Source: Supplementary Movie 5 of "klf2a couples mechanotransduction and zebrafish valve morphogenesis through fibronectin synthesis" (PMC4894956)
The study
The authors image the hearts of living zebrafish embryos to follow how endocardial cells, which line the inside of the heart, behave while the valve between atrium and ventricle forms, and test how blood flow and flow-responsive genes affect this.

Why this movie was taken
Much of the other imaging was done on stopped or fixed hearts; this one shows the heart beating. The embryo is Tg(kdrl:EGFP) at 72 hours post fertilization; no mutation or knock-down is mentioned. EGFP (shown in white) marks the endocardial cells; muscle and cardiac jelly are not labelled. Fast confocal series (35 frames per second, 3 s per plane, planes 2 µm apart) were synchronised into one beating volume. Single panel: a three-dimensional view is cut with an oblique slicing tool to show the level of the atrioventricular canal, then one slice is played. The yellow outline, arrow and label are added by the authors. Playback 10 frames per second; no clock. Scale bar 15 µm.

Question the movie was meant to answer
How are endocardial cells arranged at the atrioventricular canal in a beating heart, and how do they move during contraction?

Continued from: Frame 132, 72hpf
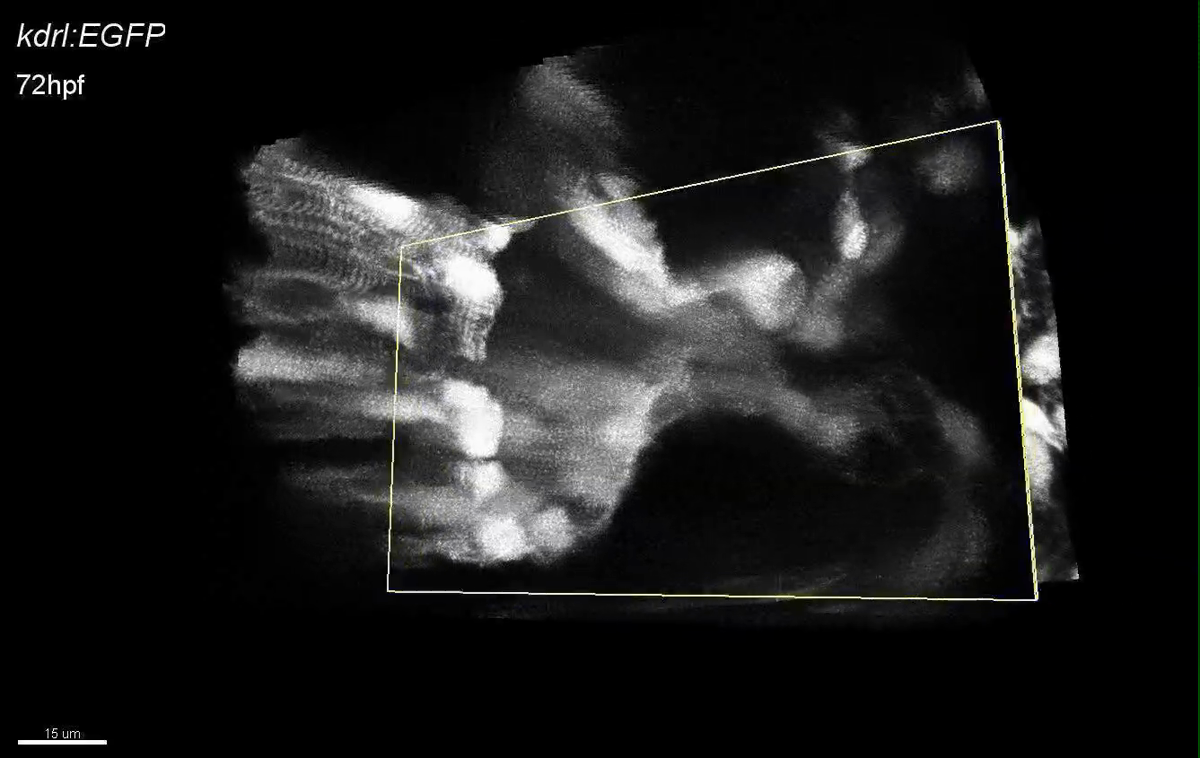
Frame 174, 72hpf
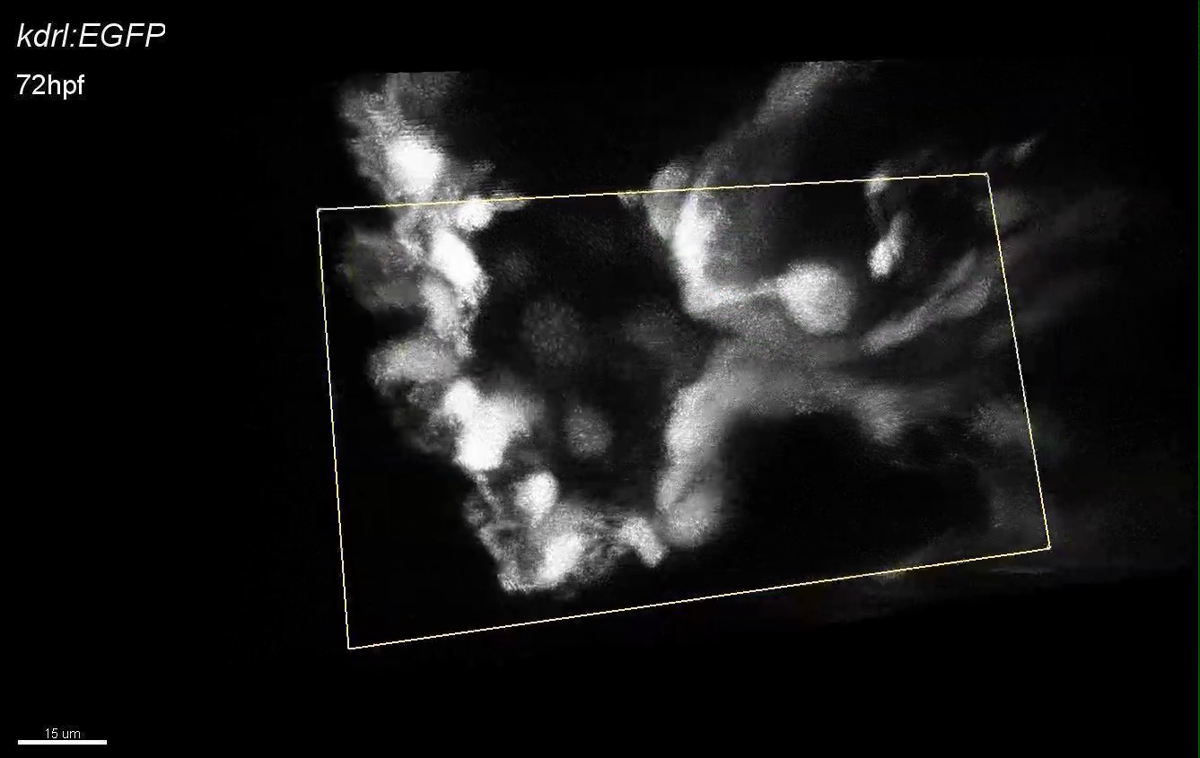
The heart is still held in one phase, but the section now cuts the canal cleanly enough to show early valve building. The authors outline the superior canal lining, and from its corner one or more endocardial cells extend into the cardiac jelly: a rounded body about 12 µm across on a thin stalk. This corrects my reading of it as a bulge on the waist's edge. It keeps its shape as the view turns, so overlap is unlikely to create it. Other zebrafish work describes canal cells entering the jelly to form the leaflet's second, jelly-facing layer, and this is probably such a step, though no migration is seen.

The dark space around the protrusion is therefore jelly. The dark interior now clearing between the bright, studded lining, probably ventricular, and the canal is probably lumen, narrowing toward the waist. Faint rounded bodies there are probably out-of-plane lining cells. At the waist, opposing linings still show no clear cleft.

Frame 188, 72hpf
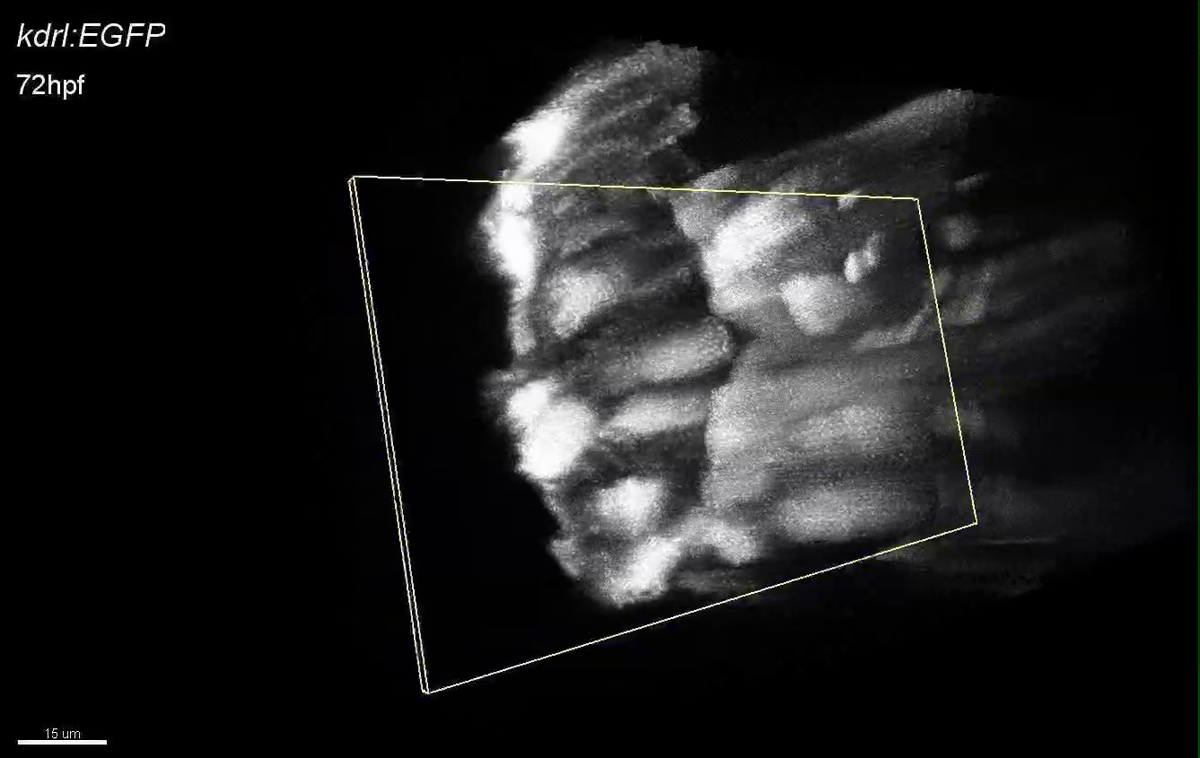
The heart is still held in one phase, so the apparent narrowing of the ventricular space is the view turning, not systole. What the turn adds is depth: the lining beside the canal is a wall around a cavity, not just a line. Bodies first hidden behind the studded, probably ventricular lining emerge one after another and reach across the dark interior as ridges separated by dark gaps. They are probably ventricular endocardial cells on its far side. Folding around early trabeculae is possible, but depth blur lengthens them, so their shape cannot decide it.

The faint round bodies slip behind the canal lining, supporting my reading of them as deeper cells.

Below the waist, the canal lining broadens into a continuous sheet with two or more swellings, hiding the dark space probably filled with jelly. The canal edge is therefore a surface of several cells in depth. The protruding body stays compact while much around it lengthens, fitting a local protrusion of one or a few cells.

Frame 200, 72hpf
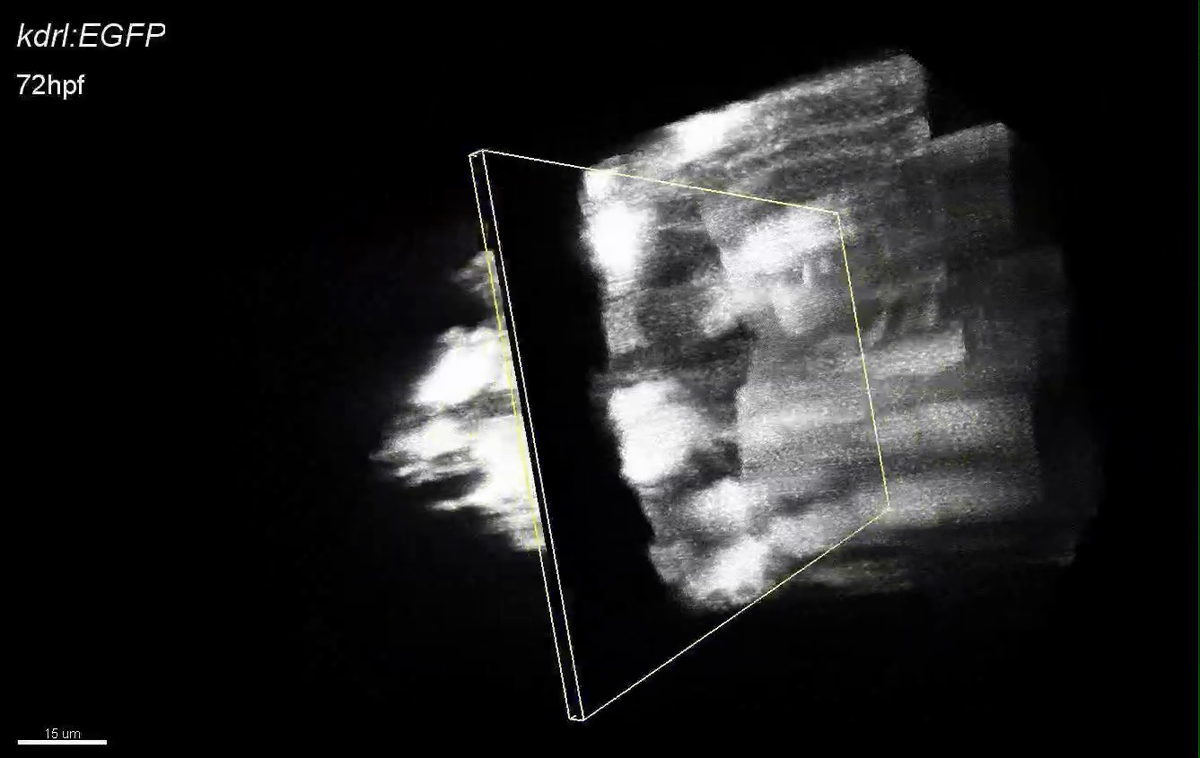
The heart still appears held in one phase. As the view swings back toward the section's edge, the space between the studded, probably ventricular lining and the canal seems to lose about a third of its width, but this is perspective, not systole, because the bright bodies along the lining keep their size and order.

The turn exposes endocardium on the far side of the cut. A first sliver grows steadily into a cluster of several very bright bodies with dark gaps, so the lining continues through the section. Its chamber cannot be assigned from this angle.

One ridge I described as crossing the dark interior now lengthens past the canal edge and overlaps its sheet. It is therefore probably a cell stretched by depth blur, which weakens the trabecular-fold alternative, at least for that ridge. The canal sheet breaks into similar parallel streaks, and rounded bodies at its upper corner lose their outlines, so this view cannot further test protrusion, layering or lumen closure.

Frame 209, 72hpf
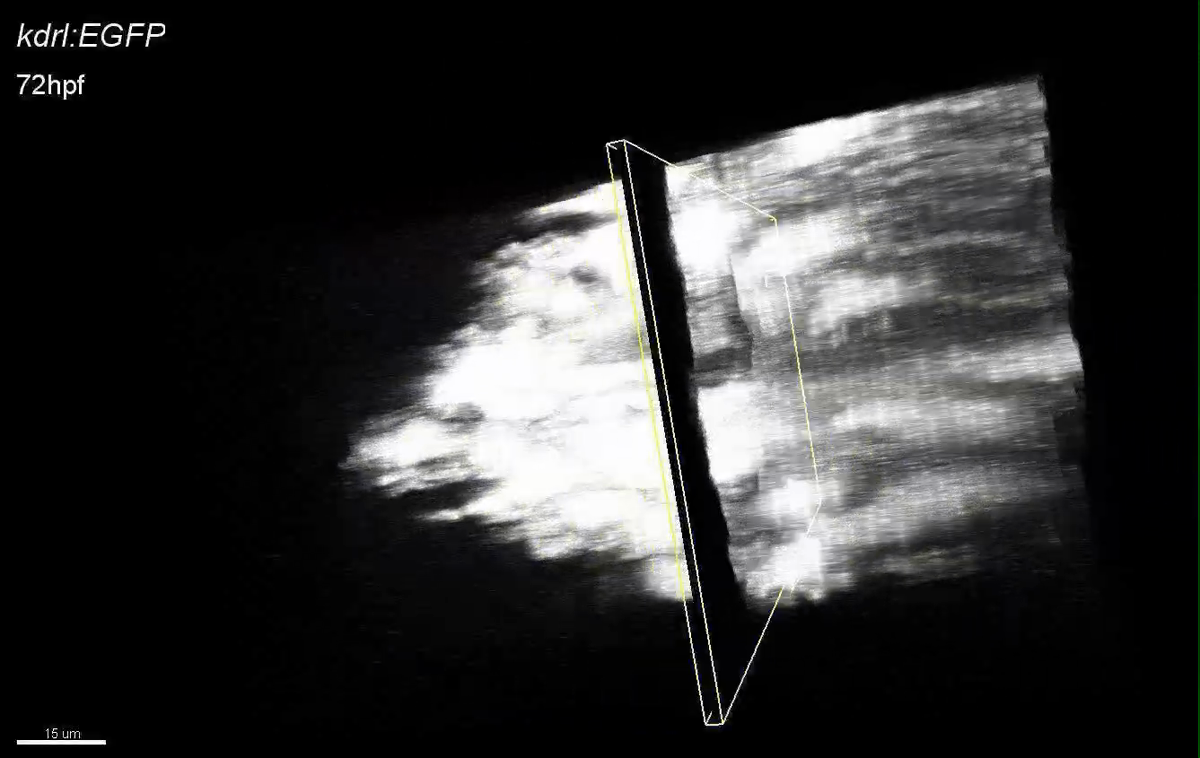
The heart still appears held in one phase: two large endocardial cell bodies in the studded, probably ventricular lining stay about 30 µm apart. The dark interior beside them narrows steadily only because the canal edge swings across it, so neither systole nor canal closure can be read from this.

The turn shows how much endocardium lies beyond the cut. The small cluster from my last note widens into a broad wedge about 70 µm across at the section, nearly as wide as the lining on the near side, tapering to an end roughly 60 µm away. The section therefore passes through a continuing lining, not along its outer edge. The taper could be a chamber wall curving closed, but signal fading and blurring with depth could also shape it, so its chamber stays unassigned.

Both sides brighten abruptly at the end, too fast for new EGFP and probably a rendering change. It merges cell bodies, leaving layering and leaflets unreadable.

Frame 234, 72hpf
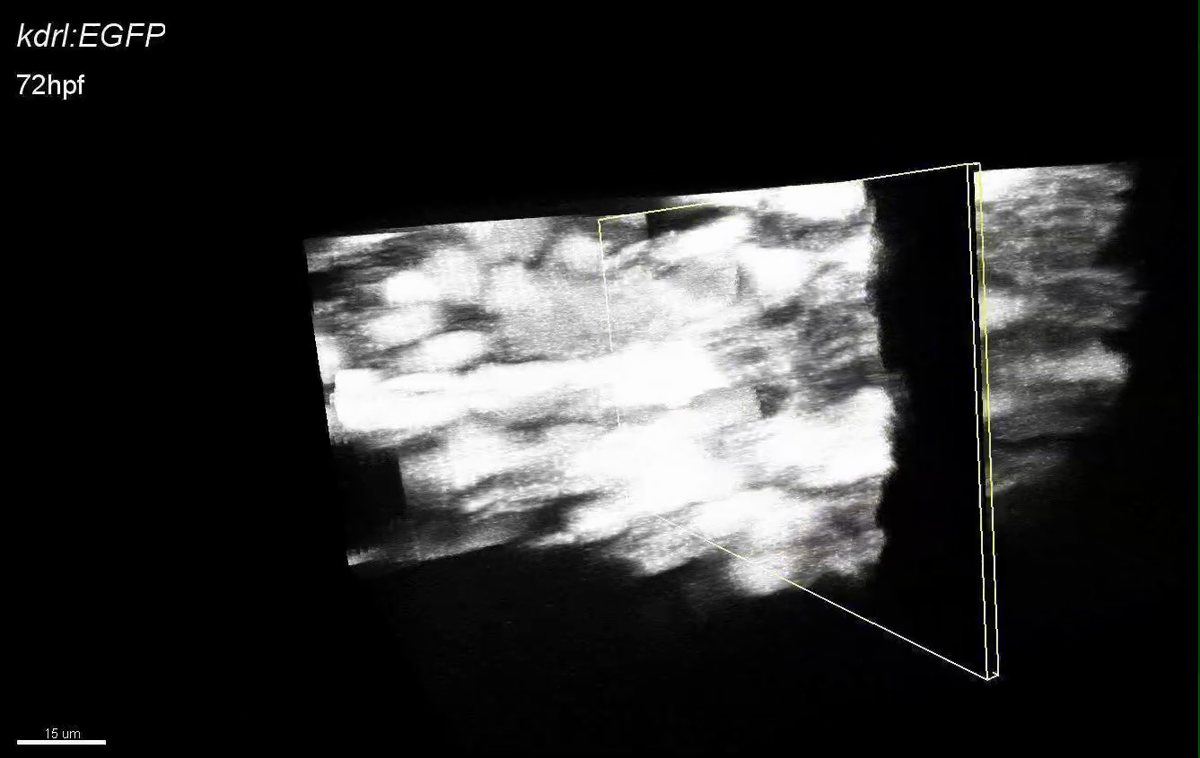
The heart still appears held in one phase, because the endocardial cell bodies slide past each other with depth but show no crowding and stretching. The near lining's shrinkage to about half its width, and the far lining's growth, are therefore the view passing through edge-on, not systole or filling. The widening dark band between them, about 16 µm across, belongs to the slicing plane and is neither lumen nor an opening valve.

From behind the far lining comes a surface where several rounded bodies, each roughly 10 µm across, lie separated by dark gaps, with an evenly dim patch beside them. This fits single endocardial cells bulging from thinly spread cytoplasm. Below them the signal stays a continuous, saturated band that could hide many cells.

That surface ends at a straight edge, probably the limit of the imaged volume. This corrects my last note: the taper was largely perspective, not evidence of a chamber wall curving closed. Chamber identity, layering and leaflets remain unreadable.

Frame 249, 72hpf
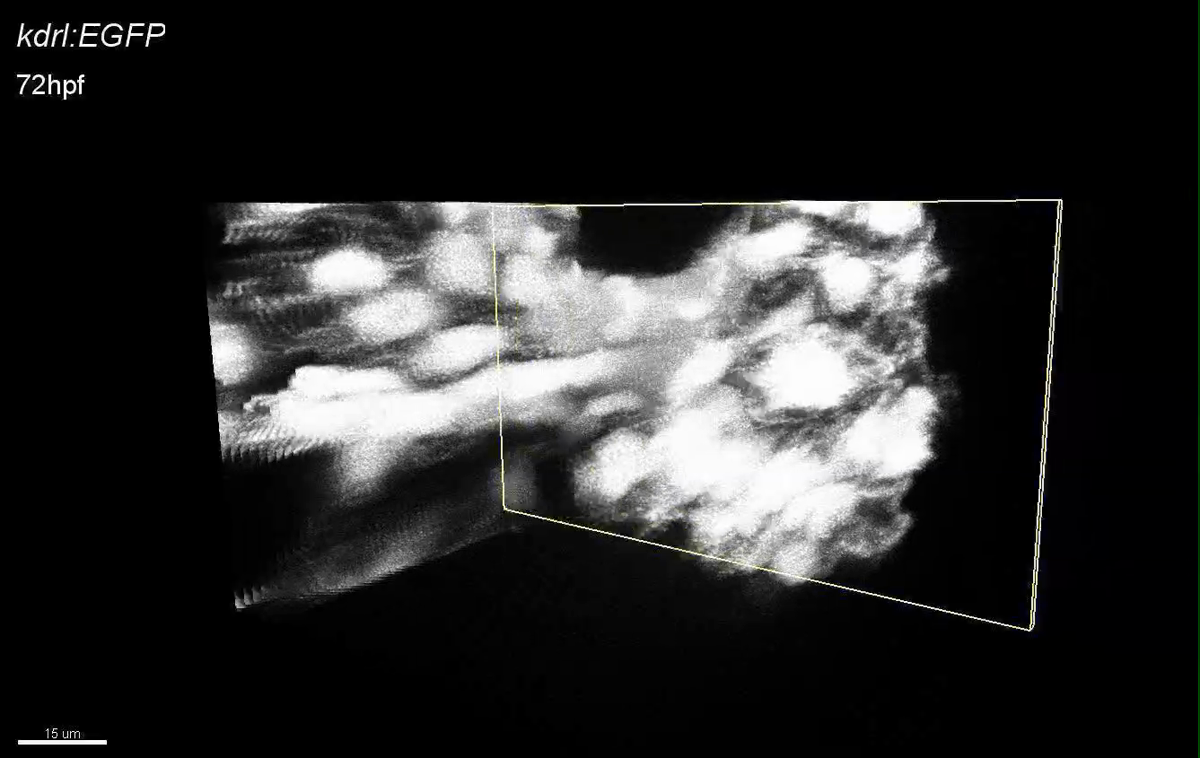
The heart still appears held in one phase, and the turn brings both chamber linings back into view around the canal. Two neighbouring cell bodies in the sparser lining move from about 11 to 19 µm apart at a steady pace without themselves stretching much, so this is perspective and not atrial filling.

The chambers my last note could not assign now separate. Endocardial cells crowd into a compact, densely studded lobe, probably the ventricle, where a large bright body emerges amid dim cytoplasm. On the other side, rounded bodies sit apart on thin cytoplasm, probably the atrial lining. A widening dark notch between them fits the groove between the chambers, with an evenly dim sheet crossing the waist below it.

The saturated band was partly overlap: ventricular bodies slide away from beneath it, leaving a narrower strand running toward the waist. The dark space opened between this strand and the faint lower flap could be atrial lumen or jelly. Canal layers and leaflets remain unresolved.

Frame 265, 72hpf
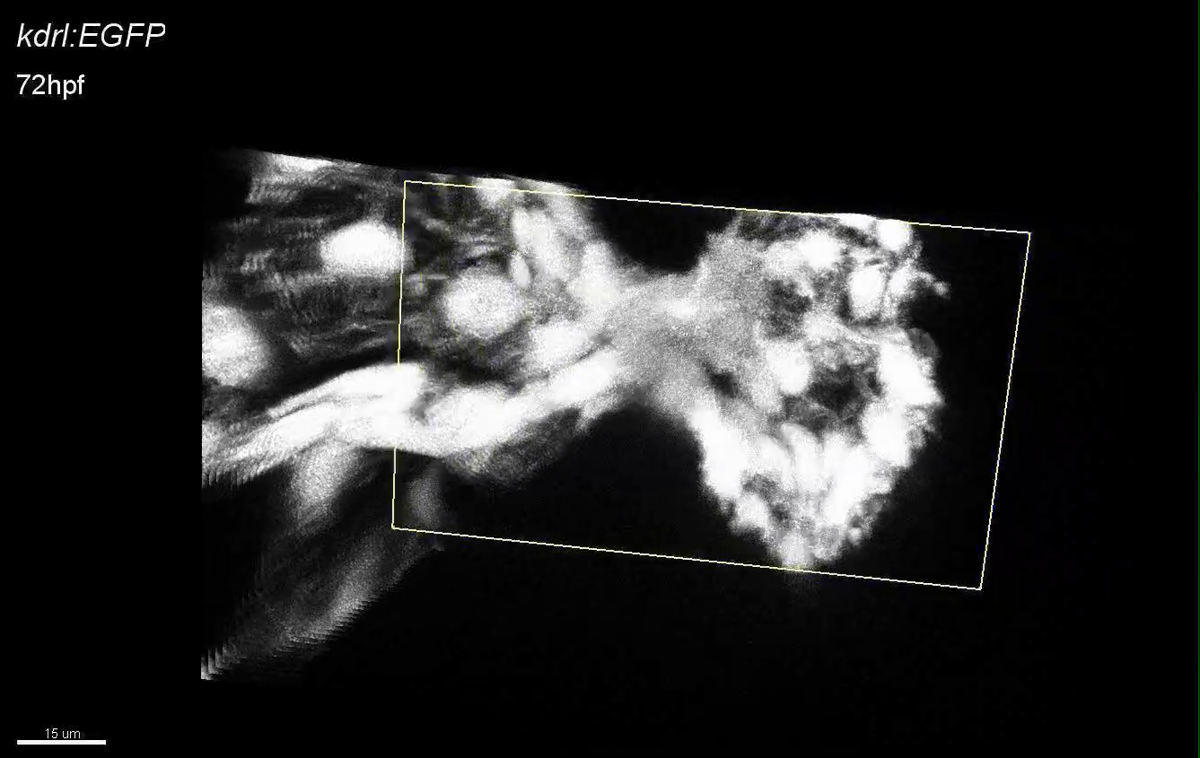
The heart still appears held in one phase, and the turn brings the section almost face-on, giving the clearest view so far of two chamber linings meeting at the canal. As deep ventricular cells slide out from beneath it, the waist stands out as a bridge about 20 µm across, with dark space on both sides. Because the lower space lies outside both linings, beside the canal, it is probably unlabelled jelly and muscle; this weakens my suggestion that it could be atrial lumen.

The ventricle now resolves into crowded cell bodies around a dark hole about 14 µm across, probably lumen or a pocket between early trabeculae. The large body that seemed to fill this area moves toward the hole's rim, so it lay at another depth. Atrial bodies stay rounder and sparser.

The waist remains evenly dim, but a short, thin dark slit appears at its ventricular end. It may be the canal's ventricular mouth between opposing linings, though a gap between neighbouring cells is possible. It cannot be traced through to the atrium.

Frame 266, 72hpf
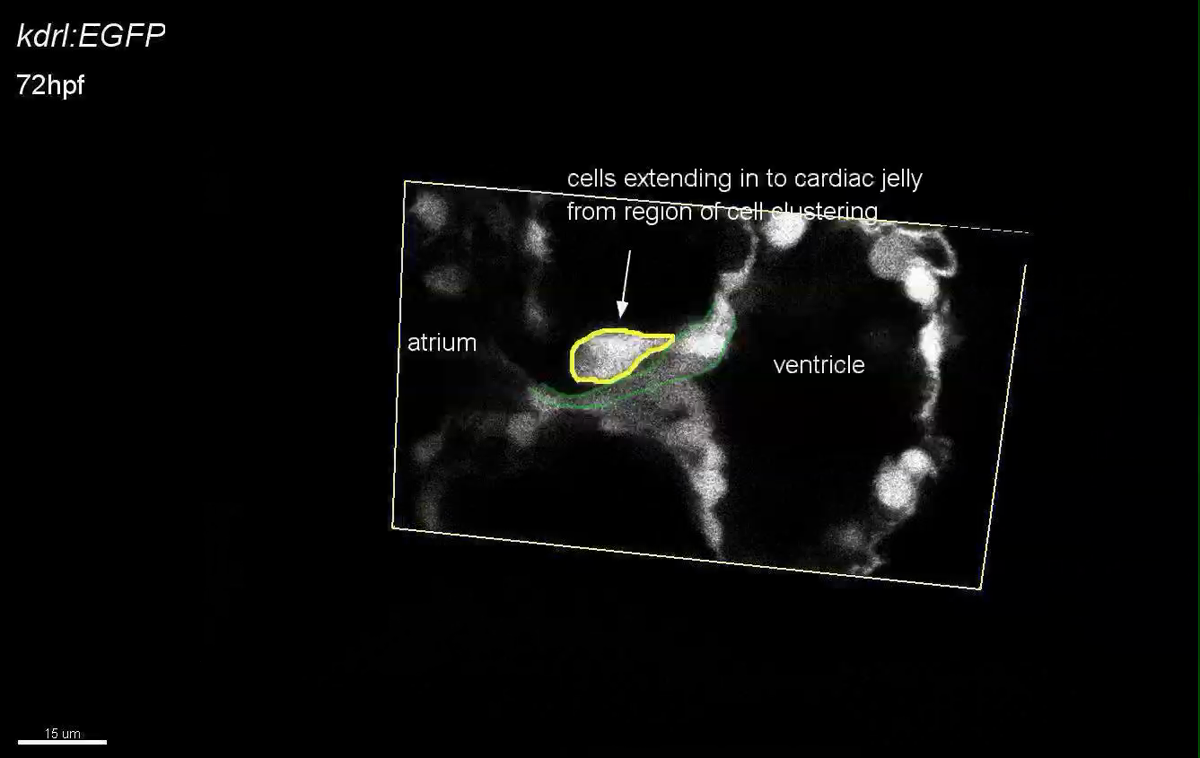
The tissue thins suddenly because the movie switches from the volume to one optical section, not because cells are lost. The moment in the beat changes too: the volume was held partway through ventricular contraction, while in this section the ventricle is nearly full, its lower end passing beyond the section's edge. Without overlap, the ventricular endocardium is a thin line with single rounded cell bodies bulging from it around a lumen about 35 µm wide. The authors' labels confirm both chambers. The crowded ventricular bodies of my last note were mostly from other depths, and its small dark hole was not the whole lumen.

At the canal, bright cells cluster at the ventricular end of the superior lining. From there one or more cells extend back toward the atrium on the jelly side: a body about 9 µm thick tapers to a stalk, some 17 µm in all. This supports my protrusion reading and probably begins the leaflet's second layer. Beneath, the superior and inferior linings meet without a clear cleft, so they are in contact with the ventricle nearly full as well as partway through contraction. The possible mouth slit is not evident here.

